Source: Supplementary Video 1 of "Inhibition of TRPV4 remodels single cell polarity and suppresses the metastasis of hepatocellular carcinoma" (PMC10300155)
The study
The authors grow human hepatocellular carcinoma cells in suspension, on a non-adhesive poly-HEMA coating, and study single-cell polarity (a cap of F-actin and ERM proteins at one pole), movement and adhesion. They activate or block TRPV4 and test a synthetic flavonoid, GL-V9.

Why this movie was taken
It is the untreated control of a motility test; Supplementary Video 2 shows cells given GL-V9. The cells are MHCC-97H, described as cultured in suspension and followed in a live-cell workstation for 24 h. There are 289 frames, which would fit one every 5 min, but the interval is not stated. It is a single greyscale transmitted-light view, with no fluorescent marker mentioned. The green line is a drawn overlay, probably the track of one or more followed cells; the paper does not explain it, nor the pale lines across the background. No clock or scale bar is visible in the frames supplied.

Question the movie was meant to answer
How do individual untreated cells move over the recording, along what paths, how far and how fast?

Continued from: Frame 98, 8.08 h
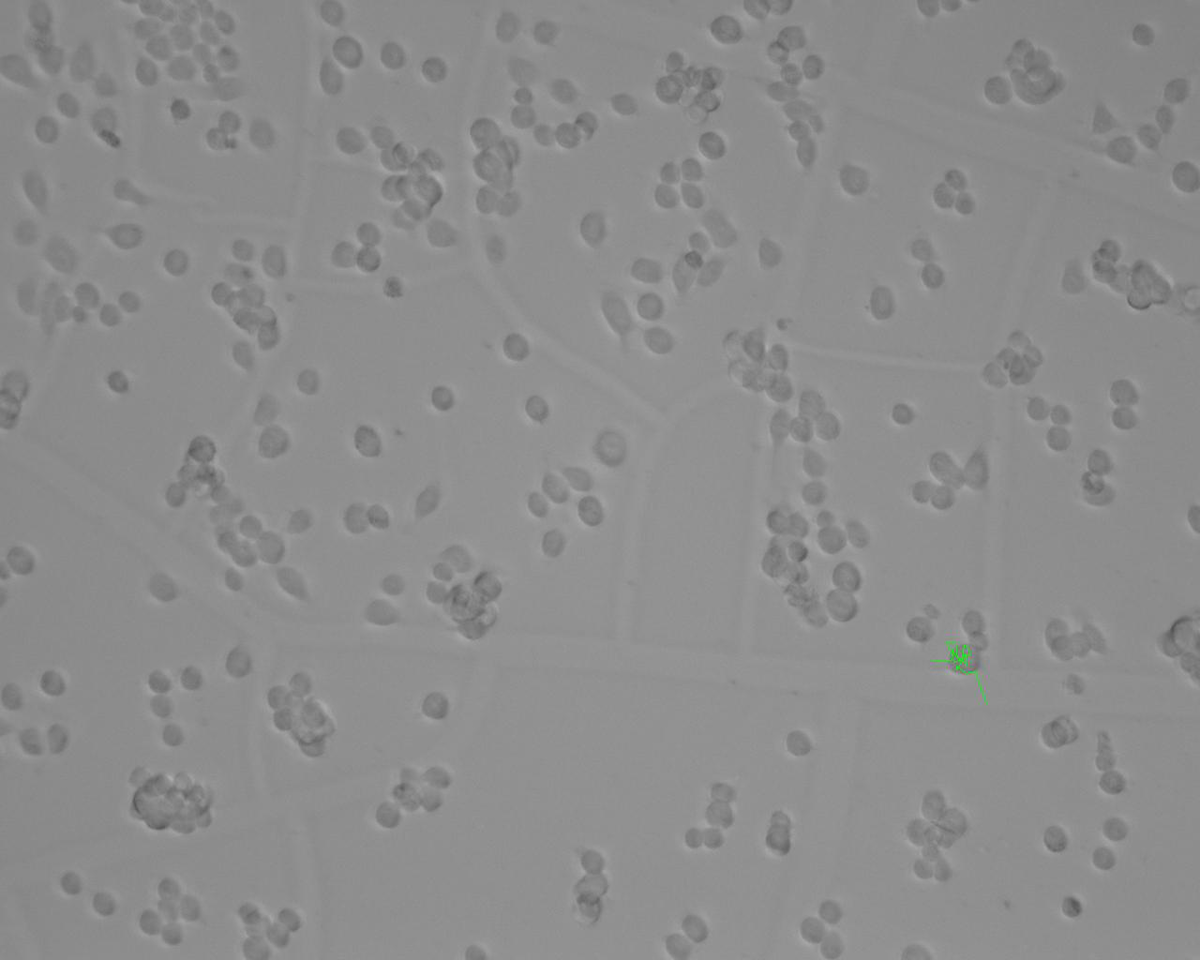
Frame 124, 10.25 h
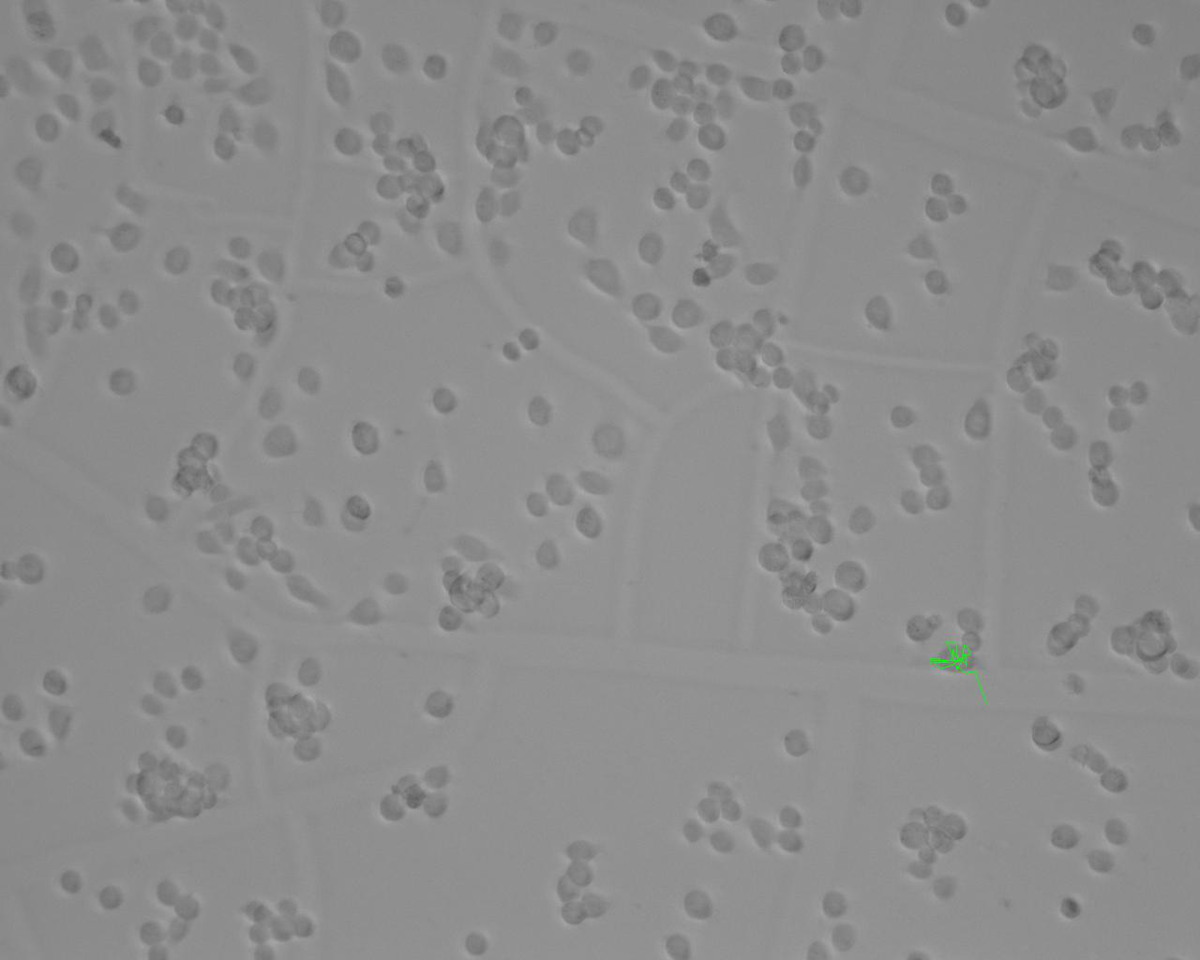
Cell division is now adding to these groups as well as chance meetings, and one case is clear: an isolated round single beside the curved pale line pinches into a figure of eight at 8.42 h and is two small touching cells by 8.50 h, as expected of a cleavage furrow. The upper member of a pair toward the right edge is replaced by two side-by-side cells by 8.42 h. A large oval cell in the small group above the tracked trio lengthens, then gives way to two by about 9.9 h. These smaller products in place also favour cytokinesis, though unstacking could mimic them.

Cells are lost too. In the upper middle of the field a condensed dark cell persists, and a neighbour abruptly crumples into a ragged body between 9.25 and 9.58 h, which fits apoptosis.

That group's tapered member breaks contact by 8.83 h and shifts about a cell diameter along a pale line, then stays oval. This fits brief, anchored motility. The earlier isolated spindle left of centre shortens, so such polarity remains reversible.

The dense top-centre knot spreads into a loose layer, and the lower-left clump again shows separate cells, weakening my contact-tightening reading there. The track gains short spurs, with little net travel.

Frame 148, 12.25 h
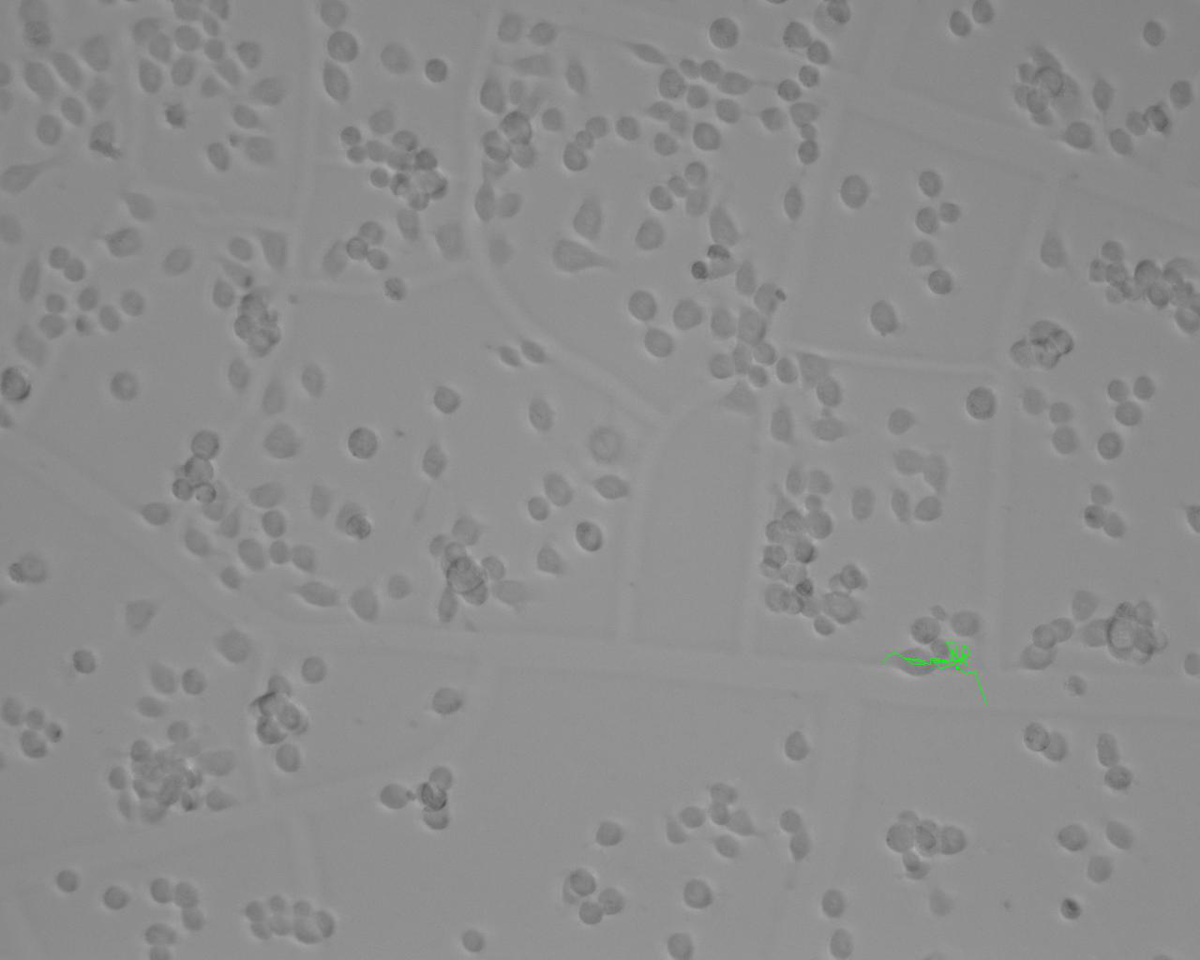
More cells now seem to be getting a grip, and the tracked one may be among them. Its track extends one to two cell diameters along a pale line, mostly by 10.92 h and again by 11.92 h, while a flattened, elongated cell emerges beneath it. That fits stepwise crawling better than the earlier jiggling, though the overlay hides the cell's edges.

Elsewhere, a pair of small round cells beside the curved pale line become pointed spindles, and a cell above the line grows a long tail. The loose group right of centre turns paler and more angular, as expected if cells flatten. Some tapered cells lie away from any visible line, so cracks alone may not explain this anchorage; the coating may be permissive more widely, or the cells may deposit matrix.

A large round cell at the edge of the long central-right clump gives way by 11.58 h to a smaller, two-lobed profile, probably a division. The nearby oval cell becomes round, perhaps before mitosis or through lost grip.

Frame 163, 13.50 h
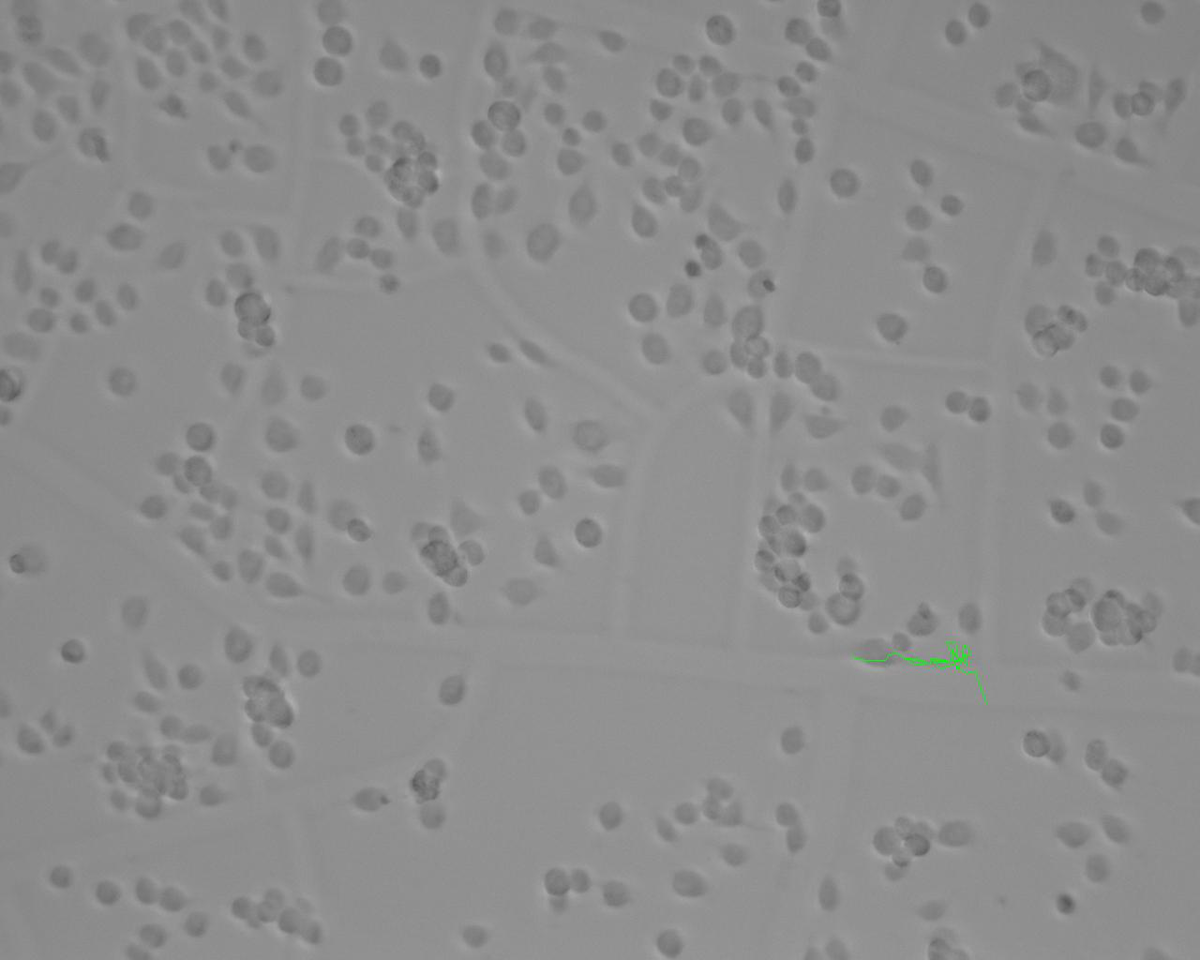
The cells keep dividing despite their weak attachment, and the evidence is again clear: an isolated large round cell on the right lengthens by 12.50 h and is two smaller touching cells by 12.58 h. With no neighbour to slide off it, this is almost certainly cytokinesis, although chromosomes are not resolved.

The tracked cell leaves one former neighbour behind but takes the small round one with it, still resting against its flank as the long, flat body advances about another cell diameter along the pale line. The round cell is probably carried by contact rather than crawling itself. A slight shift of the whole field adds a little, but the tracked cell outpaces it, which strengthens the case for slow, anchored crawling.

Grip remains reversible: a triangular cell beside the large loose group right of centre rounds up by about 12.83 h, and the long-tailed cell shifts away from its tail and becomes oval, probably by rear retraction. The spindles beside the curved line persist. Cells also swap partners: a narrow one leaves its neighbour for a single by 13.33 h, while loose cells near the right edge gather into a clump.

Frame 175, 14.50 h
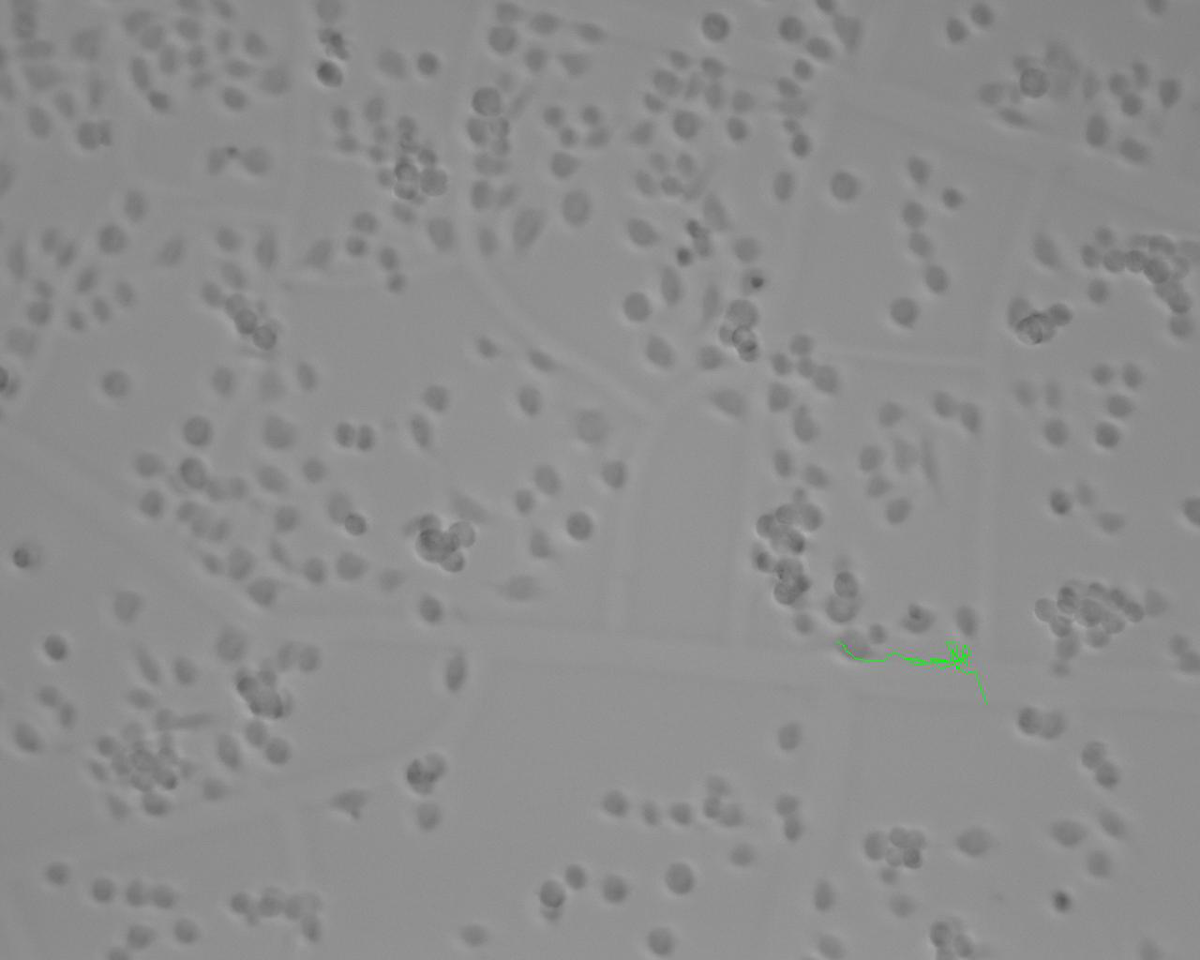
Clusters are still joining without becoming tightly knit. Toward the right edge, a ring-like group and the dense ball beside it meet by about 14.0 h, and the ball then opens into a broad sheet of separately outlined cells, with a few more hanging below it by 14.17 h. Cells with strong cadherin junctions should compact on joining, so weak contacts and unstacking again seem likelier.

The tracked cell keeps inching along but slows: its track turns off the pale line, and after allowing for a small whole-field shift it gains only about half a cell diameter while its body shortens. It may be losing some grip or changing direction; the line evidently does not fully dictate its path.

An isolated large round cell left of centre pinches at 14.42 h and is two smaller touching cells by 14.50 h, almost certainly a division. Both members of a pair near the top left die in turn: the lower one gains a sharp dark cap from 13.67 h that fills most of the cell by 14.25 h, and the upper one turns ragged and crumpled at 14.42 h. Condensation followed by break-up fits apoptosis. A low-left oval cell turns angular, while several upper-right tapered cells look rounder, though softer focus may contribute.

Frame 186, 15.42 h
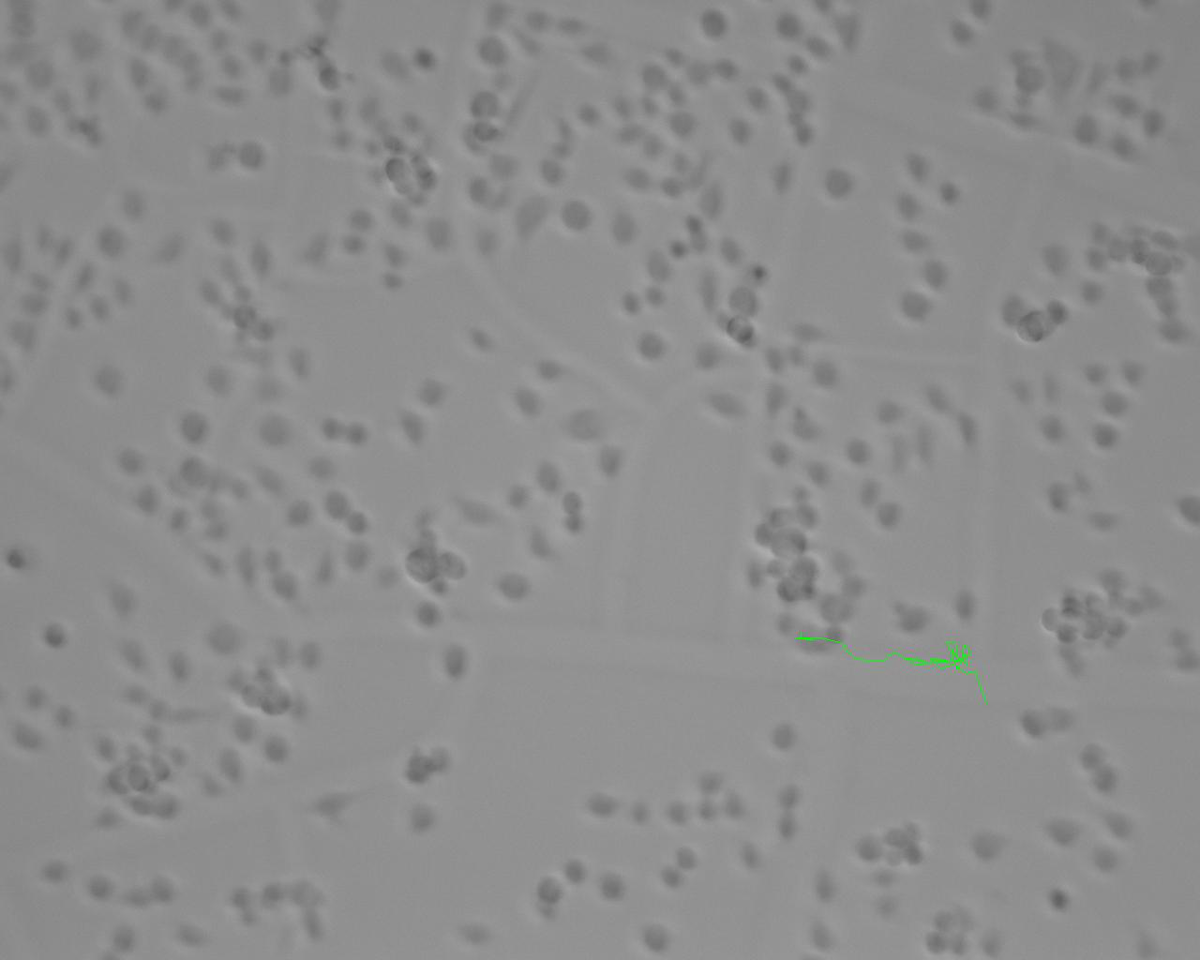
The culture is dividing in several places at once. An isolated round cell right of the central clump becomes two small touching cells by 14.67 h, another near the middle of the upper field does so by 15.00 h, and a third low in the field by 15.42 h. With no neighbour to unstack from, these are almost certainly cytokineses. Cortical tension and osmotic pressure typically round a cell for mitosis, so some large round singles may be cells preparing to divide rather than cells without grip.

The tracked cell resumes travel, gaining about one cell diameter roughly parallel to the pale line. Its track advances mainly by 14.83 h, then stalls while the flattened body catches up beneath it. That weakens my suggestion that it was losing grip and fits front extension followed by rear retraction, though tracking error could contribute. It is now close to the long clump.

Elsewhere, a large cell near the upper right looks broad and triangular, probably spreading, while a tapered cell left of centre rounds up.

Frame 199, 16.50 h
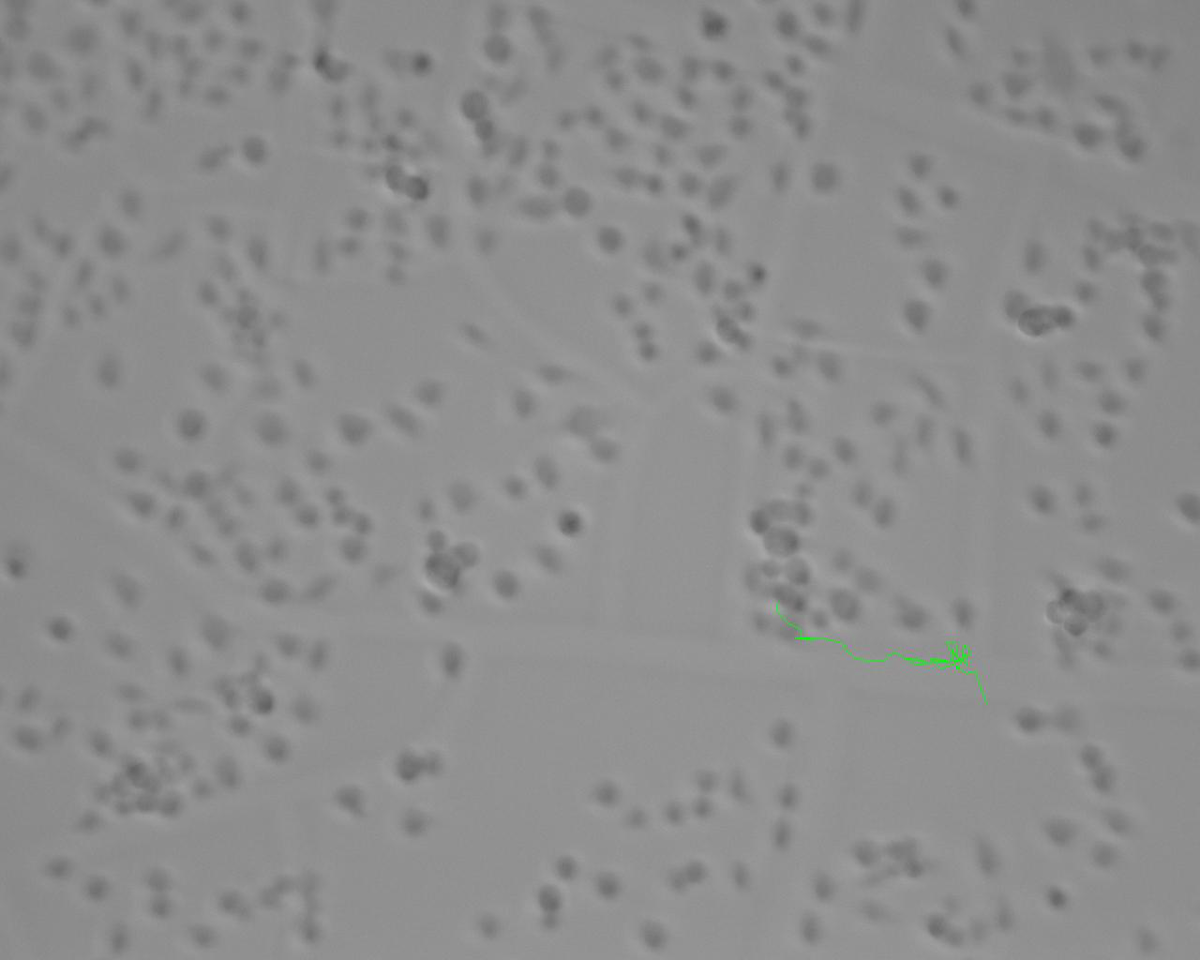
Divisions are not always final here. The two daughters left of centre, formed at 14.50 h, keep a bridge between them; at about 15.75 h the notch disappears, the pair becomes a single bar, and by 16.50 h it is one large rounded cell. No dark overlap appears, so this looks like regression of the cleavage furrow rather than stacking, probably leaving a binucleate cell, although nuclei are not resolved. Human hepatocytes in organoids regress their furrows half an hour to two and a half hours after they form, and become binucleate (PMC11090133); the delay here fits.

The sisters formed at 14.67 h right of the central clump do something different: one slides over the other by 16.00 h, and the overlap is much darker. That is probably stacking, which doubles the light path.

Above the curved pale line, an isolated round cell gives way to two smaller touching cells between 16.33 and 16.50 h, probably another division.

The tracked cell reaches the lower edge of the long clump; its track turns away from the pale line by about one cell diameter, mostly by 16.33 h. The flattened body itself stops below, so contact with neighbours probably slows it. The lower-left spindle rounds up, and both lower-left clumps loosen, so grip and cohesion remain reversible.

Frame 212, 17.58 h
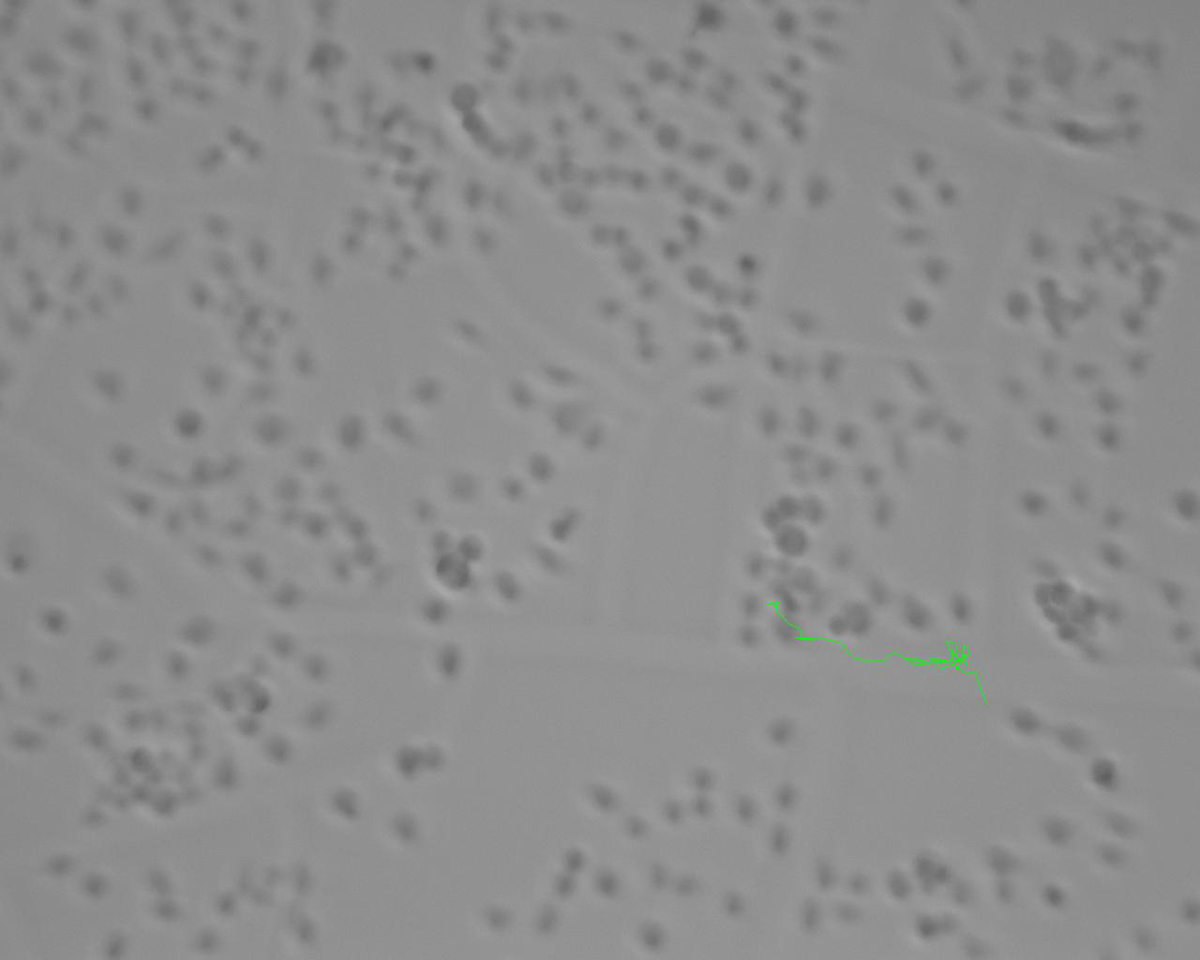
Several stacked clumps are collapsing into flatter, more open groups, so these cells still hold each other only loosely. Near the right edge, a dense knot keeps its shape until 17.25 h, then by 17.42 h releases a round cell to one side and opens into a branched group. That is faster than these cells usually crawl, so weak contacts probably gave way and upper cells tumbled down, although growing grip on the coating could help pull such groups apart. A knot near the top left also loosens into separate cells, and the clump beside it unrolls into a curved chain. The ball lower on the right instead packs more tightly, so this is not uniform.

The stacked sisters right of the central clump start to slide apart from about 17.1 h, and the dark profile becomes two-lobed. Their overlap was therefore reversible, and this two-lobed stage is not a new division.

Beside the long clump, the small round cell that had travelled with the tracked one moves up to a large round cell and touches it by 17.50 h. The large cell keeps its size, so this is a meeting, not a split.

The track gains about half a cell diameter early, then stalls among neighbours, consistent with contact slowing its cell.

